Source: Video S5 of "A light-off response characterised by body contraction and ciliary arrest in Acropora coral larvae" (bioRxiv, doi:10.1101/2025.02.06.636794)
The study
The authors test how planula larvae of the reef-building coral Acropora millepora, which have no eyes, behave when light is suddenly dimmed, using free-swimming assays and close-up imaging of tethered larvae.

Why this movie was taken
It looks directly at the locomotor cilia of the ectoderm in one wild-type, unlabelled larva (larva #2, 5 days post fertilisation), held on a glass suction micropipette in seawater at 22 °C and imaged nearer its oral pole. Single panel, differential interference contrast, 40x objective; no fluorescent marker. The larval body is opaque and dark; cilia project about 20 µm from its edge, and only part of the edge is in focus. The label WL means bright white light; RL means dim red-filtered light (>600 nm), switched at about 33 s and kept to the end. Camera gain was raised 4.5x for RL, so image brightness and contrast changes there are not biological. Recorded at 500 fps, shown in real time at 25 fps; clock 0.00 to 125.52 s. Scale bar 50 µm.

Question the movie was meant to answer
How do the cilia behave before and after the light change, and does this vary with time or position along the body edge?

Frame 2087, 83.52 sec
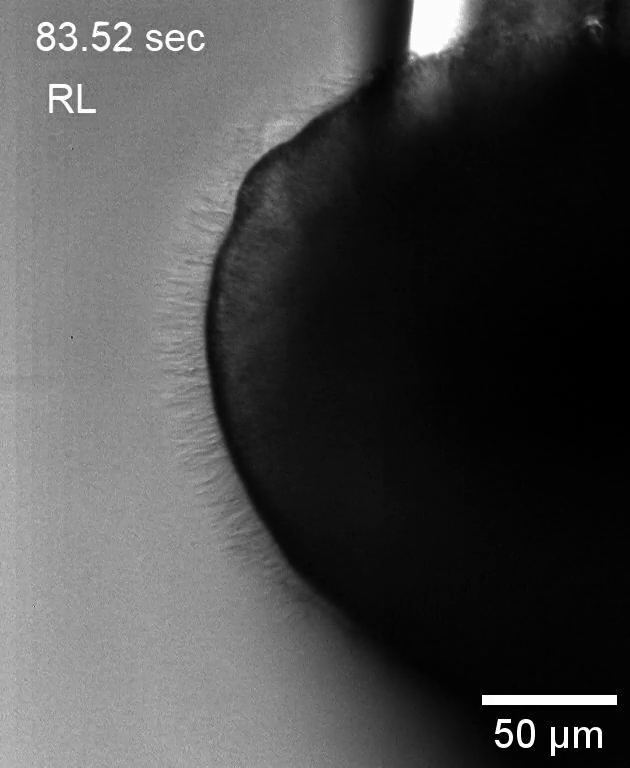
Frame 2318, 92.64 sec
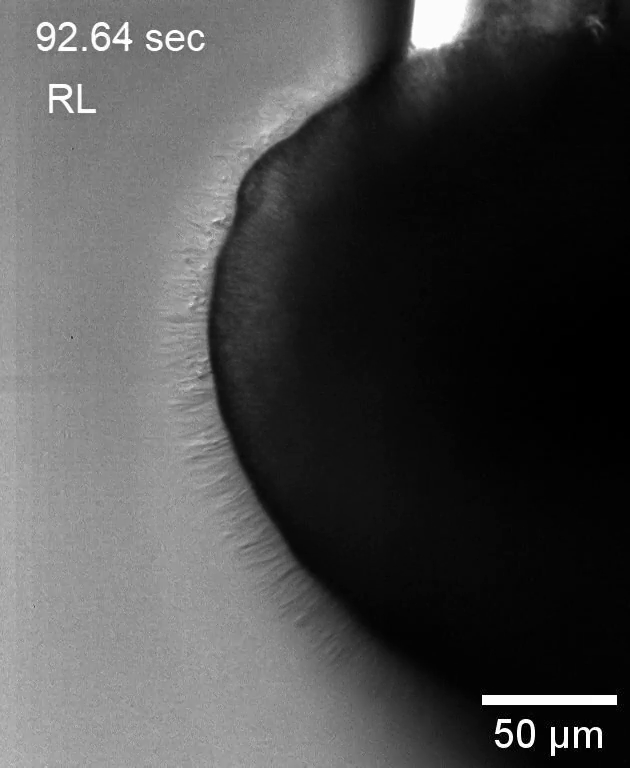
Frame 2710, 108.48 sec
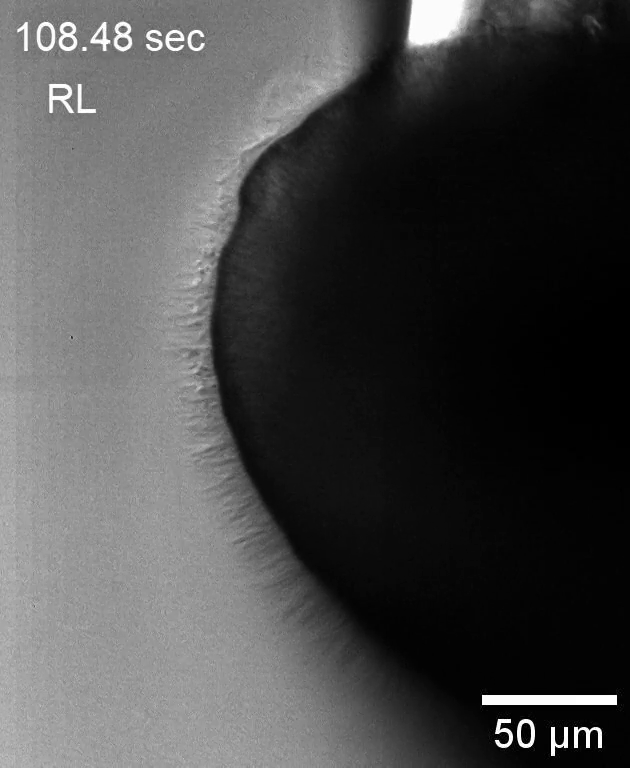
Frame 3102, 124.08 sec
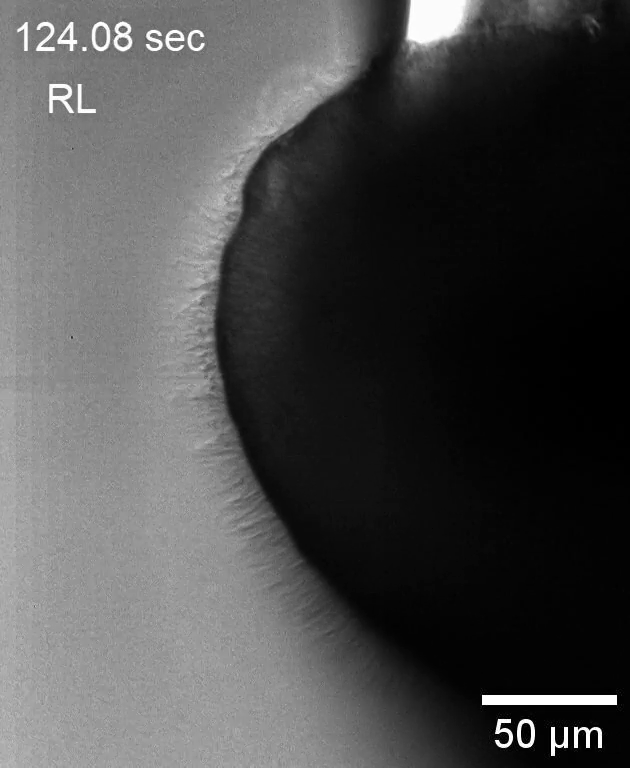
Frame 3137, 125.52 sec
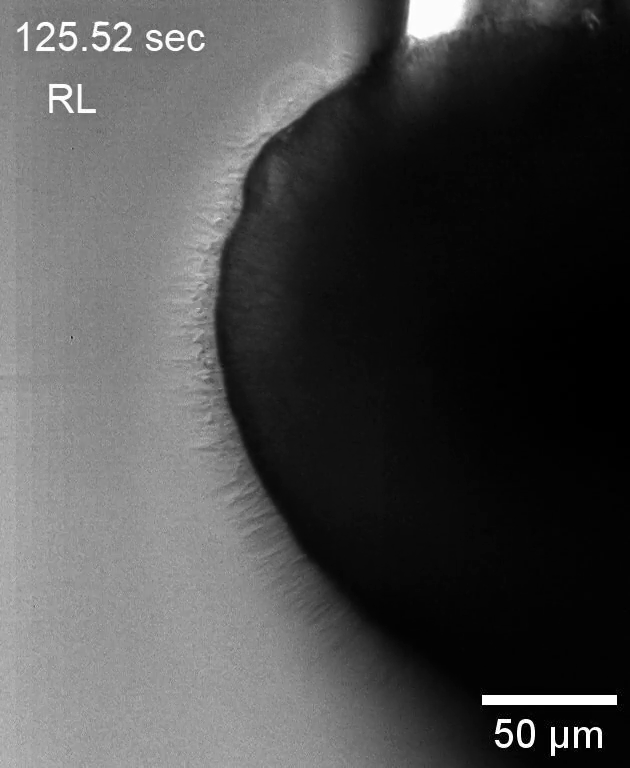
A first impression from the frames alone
Short arrest near the pipette and prolonged arrest on the flank, with a nearly stationary border. Seen: the bulge and mid-edge lose the uniform fringe from about 85-88 s and change posture again, while the flank keeps a parallel outstretched fringe to 125.52 s. The border hardly moves after about 100 s. Inference: arrest and recovery follow different spatial rules. Arrest travels onto the flank but recovery does not follow, so arrest duration, rather than just arrival time, probably differs by region. Regional differences in adaptation, second-messenger clearance, innervation or cell type are candidates. Suction near the pipette is a non-biological alternative.

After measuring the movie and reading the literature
Cilia restart near pipette, stay stopped further along
In one coral larva, a stop in ciliary beating spread along the body edge after dimming; cilia nearer the holding pipette moved again within roughly 5 to 9 seconds, while those beyond a nearly fixed border stayed largely still to the end of the movie, as the authors already report and plot.

When bright light is dimmed, Acropora millepora larvae contract and their locomotor cilia stop. In larva #2, held near its oral pole, the stop came about 45 s after dimming. The first reader saw cilia near the pipette soon change posture again while the far flank kept an outstretched fringe to the end.

No test of cause is possible with these movies: there is one larva, one dimming, no moved pipette, and the recording ends with the flank still stopped. An attempt to repeat the result in Video S4 with my measure failed.

The observation itself holds. I straightened the cilia band and compared fringe shape between frames 0.24 s apart. In the inner zone, 13 of 13 positions arrested and then moved again; on the flank, 10 of 11 showed the arrest and 0 of 11 returned to mostly moving. At 90-110 um correlation went from 0.34 to 0.73 and back to 0.26-0.38; at 145-160 um it went from 0.41 to 0.84 and was 0.74 at the end. The border stayed at 138-142 um after 100 s. Inner arrest lasted a median of 5-9 s depending on settings.

Some measurements qualify this. Flank positions show occasional low-correlation spells, mostly at the border and beyond 180 um, and the outermost fringe was too blurred before arrest to time well. The authors' 500 fps periodicity map nonetheless shows the same two zones.

The interpretation is partly supported: arrest duration differs by region in this larva. That recovery follows a separate spatial rule is not established, because restart times within the inner zone rise weakly with distance, with a late patch. Adaptation, messenger clearance, innervation and cell type are untested. Suction remains possible. Larva #1 restarts some 300 um from its pipette, by rough reading, and its border shifts, so neither a pipette rule nor a stationary border can be generalised.

The finding is in the source paper: its text says d=0-100 um recovered while d=100-166 um remained motionless, and Fig. 4Bii and 4Cii plot it. The published version repeats it. Fig. S4 adds patchy flow in six larvae, and A. tenuis also resumes swimming in dim light. What remains is small: dwell times by position, and a border roughly 15-30 um from the oral-pore arrow, a lead from one larva. Repeated dimmings with the pipette moved and the mouth marked would decide between anatomy, pipette and chance.

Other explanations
These concern cause and are not mutually exclusive.
1. Suction or contact at the pipette favours early restart (about 25%). For: the restarting zone lies nearer the pipette in larva #2. Against as a general rule: in larva #1 the restarting stretch (d=200-370 um) is around the aboral end, and its nearest end is about 300 um along the surface from the blurred pipette (rough reading of a small picture). But in larva #1 too, the restarting end appears to be the nearer of the two ends by surface path, so this is not refuted.
2. Chance patchiness unrelated to dimming (about 25%). For: larva #1 is patchy in white light, and larva #2 responded only after about 45 s. Needs repeats.
3. Focus or posture artefact creating the two zones (about 7%). For: contraction brings the flank fringe into focus at 80-86 s, and pre-arrest correlation at 185-195 um is already 0.6. Against: edge motion is visible on the flank before arrest, 150-170 um rises from 0.36-0.50 to 0.83-0.86 and stays, and the wavelet kymograph agrees.
4. Movement without beating in the inner zone (under 5%). My 4 frames/s cannot give frequency. Against: the authors' 500 fps periodic signal returns there.

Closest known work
Nearest: PMC13245902 (opened in passages), the J Exp Biol version of this same paper: same sentence, same larva, same data. What is left as new: only the dwell-time numbers by position and the rough position of the border relative to the oral-pore arrow.
PMC7572417 (opened): A. tenuis slows within 10 s of dimming, minimum at 30-40 s, then resumes swimming in the dimmed light. Same: recovery without light returning. Differs: whole-animal speed, no cilia map.
PMC5531833 (opened): Platynereis, nerve-driven arrest of all cilia together. Differs: synchronous.
PMC5612019 (opened): Trichoplax, secreted peptide arrests cilia across the animal. Same: slow signalling idea. Differs: no regional restart in the passages read.
PMC7017327 (not opened; search result): review of neuronal control of cilia.

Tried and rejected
Raw frame differences across time: confounded by light switch and focus. First edge tracing failed on the bright ectoderm rim after 80 s and was replaced. S4 as an independent repeat: failed; correlations at 200-370 um did not clearly fall on restart or exceed them where arrest is plotted. A recovery wave: weak, threshold-dependent, with a late patch; not claimed. My earlier wording that flank dips never last was too strong: a sustained-low rule did fire at several flank positions, though none became mostly moving. S2 and S3 cannot show cilia.

